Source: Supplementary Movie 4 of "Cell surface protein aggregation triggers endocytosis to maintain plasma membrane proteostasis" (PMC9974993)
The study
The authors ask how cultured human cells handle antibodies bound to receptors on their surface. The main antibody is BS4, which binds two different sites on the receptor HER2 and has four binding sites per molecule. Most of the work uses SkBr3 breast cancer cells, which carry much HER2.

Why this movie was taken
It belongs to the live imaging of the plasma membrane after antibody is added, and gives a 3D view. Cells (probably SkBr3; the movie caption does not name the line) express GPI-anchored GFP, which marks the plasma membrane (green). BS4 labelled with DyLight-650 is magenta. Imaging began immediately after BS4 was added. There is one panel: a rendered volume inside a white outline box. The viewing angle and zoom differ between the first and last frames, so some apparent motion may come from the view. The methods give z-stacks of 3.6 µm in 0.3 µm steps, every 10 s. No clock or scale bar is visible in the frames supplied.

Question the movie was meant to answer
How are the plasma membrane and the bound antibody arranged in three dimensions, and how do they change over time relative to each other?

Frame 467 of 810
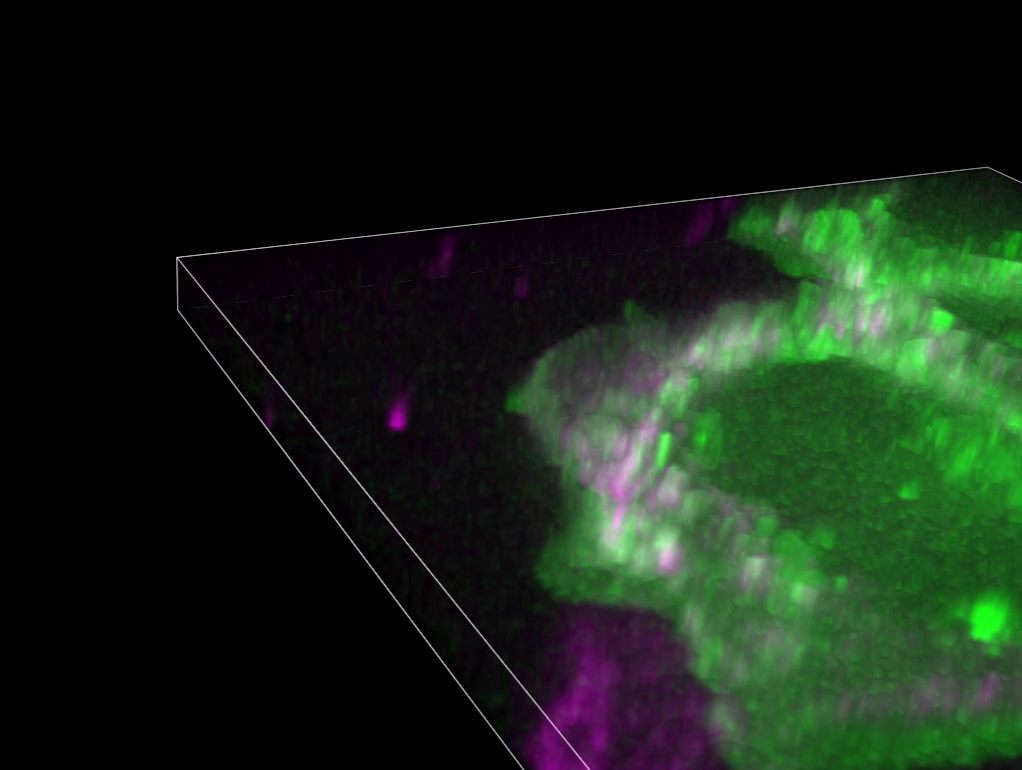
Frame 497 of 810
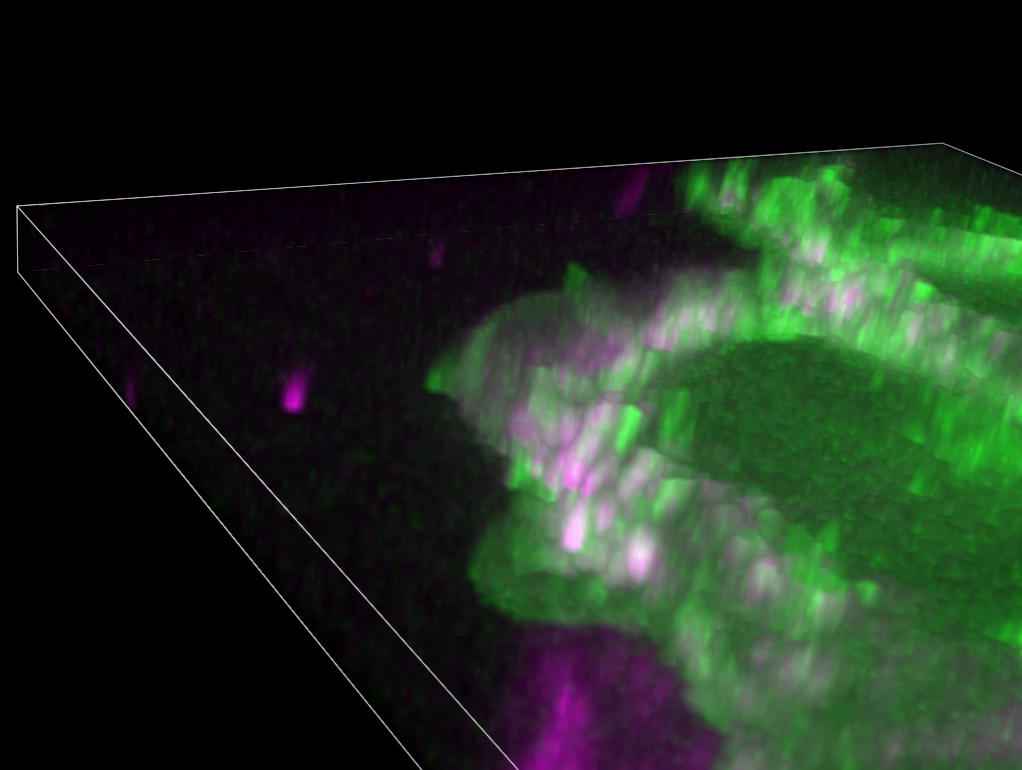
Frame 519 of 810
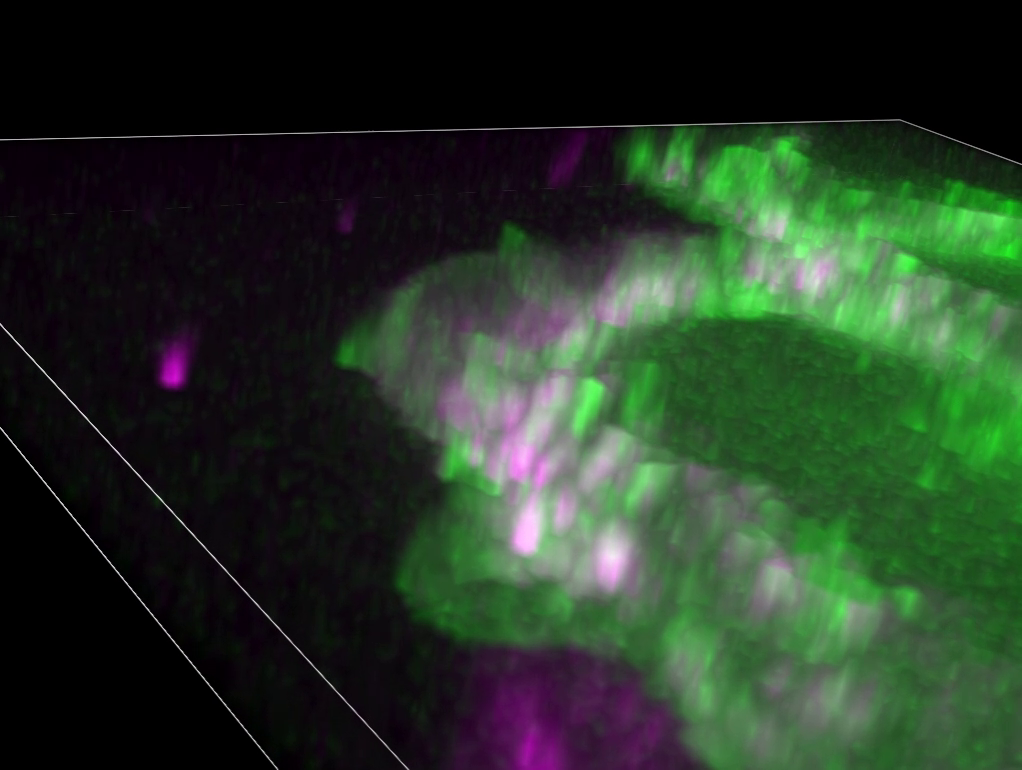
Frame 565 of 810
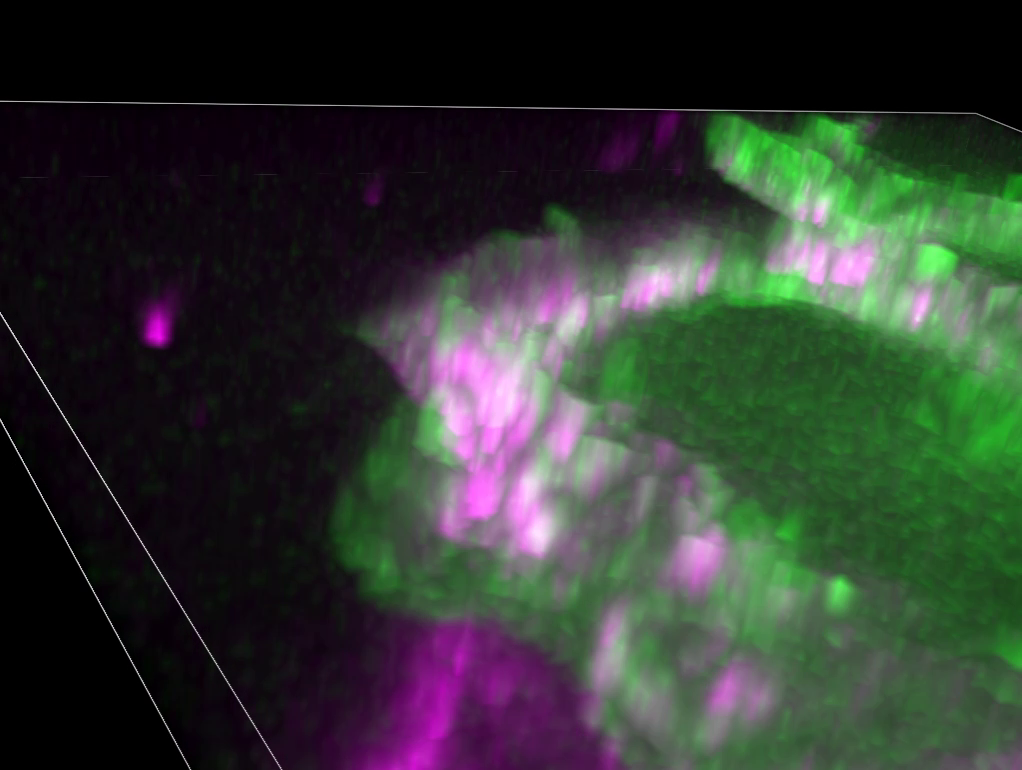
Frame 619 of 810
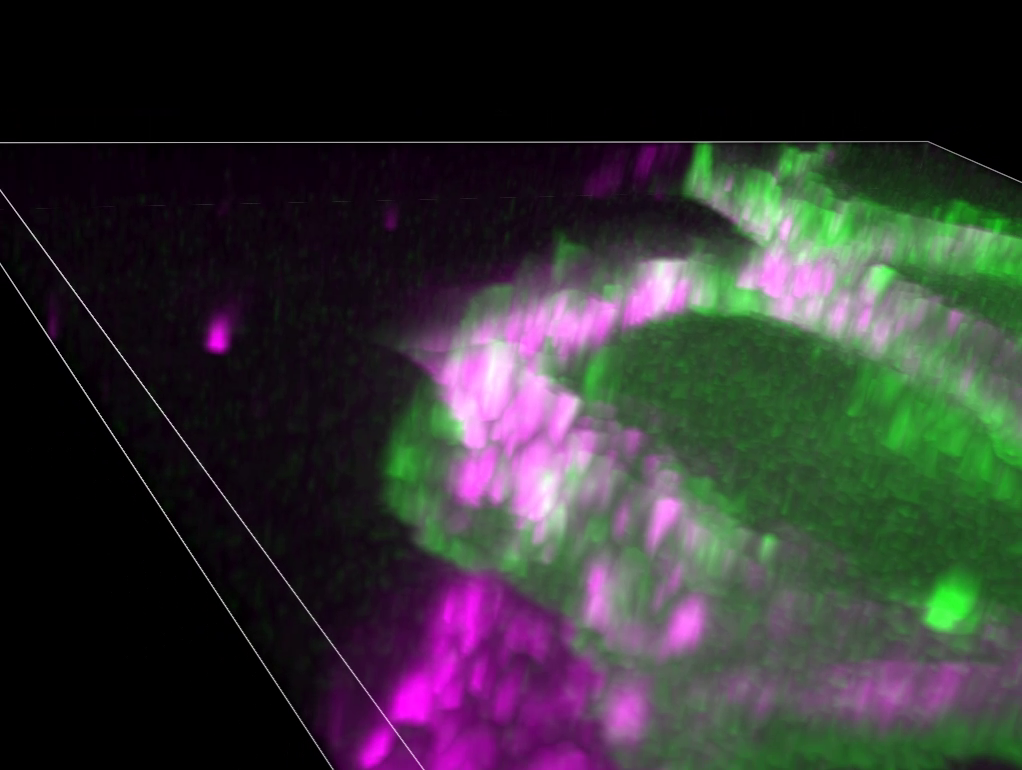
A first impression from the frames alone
BS4-bound HER2 stays in the folds while fresh lamella extends nearly free of it. Frames show: at 355-414 the inner lobe carries BS4 roughly in line with GPI-GFP. As the lobe folds back (467-619), BS4 foci merge into a belt. By 805 the regrown edge carries clear GPI-GFP and little BS4 beside a very BS4-dense belt. Established: GPI-anchored proteins and free receptors normally diffuse over a lamella within tens of seconds, and multivalent cross-linking slows receptors. Inference: the two surface markers are being sorted. GPI-GFP re-enters new membrane and BS4-bound HER2 does not, so each withdrawal and regrowth cycle could act as a one-way ratchet that packs bound receptor behind the edge. Alternatively, new lamella lacks HER2 or has had too little time to bind BS4.

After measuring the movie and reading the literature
Regrown cell edge holds little clustered HER2 antibody
When the cell edge folds back it sweeps antibody-bound receptor inward, and the edge that regrows has far less of it than the bright belt behind, as the authors already say; but it is not empty, and only 2 of the 3 cells measured show this.

An antibody that cross-links HER2 is added to living cells whose membrane carries GPI-anchored GFP. The first reader saw a lobe fold back, antibody gather in a belt, and a fresh lamella extend almost without antibody, and proposed a one-way ratchet.

The tests that would decide the cause are missing: no monovalent HER2 label, no bleaching of the belt. Two results also go against the strong form. The regrown edge is not nearly free of antibody, and 1 of 3 cells shows no depletion.

The sequence itself is real. The main movie is a rotated rendering with a clipped belt, so I measured Movies 2 and 3, which match each other and, by eye, the main cell. The lobe withdraws between 1:10 and 3:10 while antibody arcs sweep inward, and a lamella regrows from about 3:30. In Movie 2 the belt has 4.5-8 times the antibody-to-GFP ratio of newly covered edge at 7 of 7 times. The upper-left cell in that field shows 2.5-5 times from 5 minutes on. The Movie 6 cell does not: 0.8-1.3 times. So 2 of 3 cells.

Compared with flat cell body, the edge is lower only in the main cell, at 5 of 7 times with three body boxes; in the other two cells it is higher than its own body. The regrown lamella has about the same ratio, near 0.55, as the first lobe had at 1:20-1:40, against 0.06 before labelling. It then stays roughly flat for seven minutes, whereas the first lobe rose to about 1.0 in two. Newly covered edge rose to 0.84-0.93 at 15:00-16:40. Repeated loss at each cycle is not seen, and lack of binding time is unlikely unless local antibody was used up.

The best reading is that cross-linked receptor is carried inward and held or taken up in the belt, while the edge keeps a diffuse, weakly labelled pool. The sweep is seen in one cell; immobility is inferred, supported by bleaching with a similar antibody. Loss of HER2 from the lamella cannot be told from exclusion of bound HER2.

The source paper already says this: antibody is concentrated by inward-moving lamellipodia, and those that 're-extended' 'were now depleted of bound antibody', citing Movies 3 and 4 and Fig. 2d. Supplementary Fig. 3b shows the same field. HER2 caps are also known with another biparatopic antibody. What is left is the ratio and an unexplained difference between cells, which would need raw stacks of more cells.

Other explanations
1. The belt, not the lamella, is the special place: clusters concentrate there and the edge simply keeps diffuse label as flat membrane does. For: edge near body level, equal to early lobe. Against: below all three body boxes at 5 of 7 times in one cell. 0.5; overlaps with the main explanation and differs only in whether anything is excluded from the edge.
2. Display contrast against a clipped belt makes a moderately labelled edge look empty. Explains the wording 'nearly free' (0.6), not the whole difference: upper-left cell belt is at most 11% saturated and still 2.5-5 times higher from 5 min. 0.1 alone.
3. Too little time to bind BS4. Against: first lobe rose from 0.06 to about 1.0 in 2 min; lamella present for 7 min did not rise. Local antibody depletion is not excluded. 0.1.
4. New lamella has little HER2 because the belt has captured it. Not separable without a monovalent label. 0.35 as contributor.
5. Internalised BS4 and out-of-focus haze inflate belt and body. For: spots in late frames; haze outside the edge mask 22-38 grey levels from about 3 min. 0.35 as contributor.
6. Camera motion: the pattern is in unrotated Movies 2 and 3. Below 0.03.
7. Bleaching: GFP falls by about half in 30 min, which raises BS4/GFP. Below 0.05.

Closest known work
PMC9974993 (source, passages opened): states the same observation from the same movie; lacks the ratio, the count of cells and the contrast with Movie 6. PMC10011572 (passages opened): a biparatopic anti-HER2 antibody gathers HER2 into polarised caps in 10-15% of SK-BR-3 cells at 5-15 min; same receptor and cells, no regrowing lamella in the passages read. PMC8213836 (passages opened): tetravalent biparatopic antibody almost stops HER2 recovery after bleaching on BT474; immobility, no lamella. PMC4048462 (abstract opening only): models retrograde membrane flow and diffusion for LDL receptors. PMC5299216 (abstract opening only): lamellipodium-bound bead carried rearward by actin. Left as new: only the numbers and the difference between cells.

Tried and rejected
My first draft said regrown lamella is about half the flat body. That rested on one body box; with three boxes in Movie 2 it holds at 5 of 7 times in the main cell and in neither other cell, so it is narrowed. In the upper-left cell the edge is above its own body box at 8 of 8 times. Whole-edge distance profiles mix lobes and folds. Edge step ratios rejected because of haze in both channels. Hand boxes in Movie 6 replaced by detected newly covered pixels and a stricter window away from neighbours, with the same result. Movie 7 not measured because of surface rendering. The body ratio in Movie 6 depends strongly on the box (0.43-0.95 at 3:30).

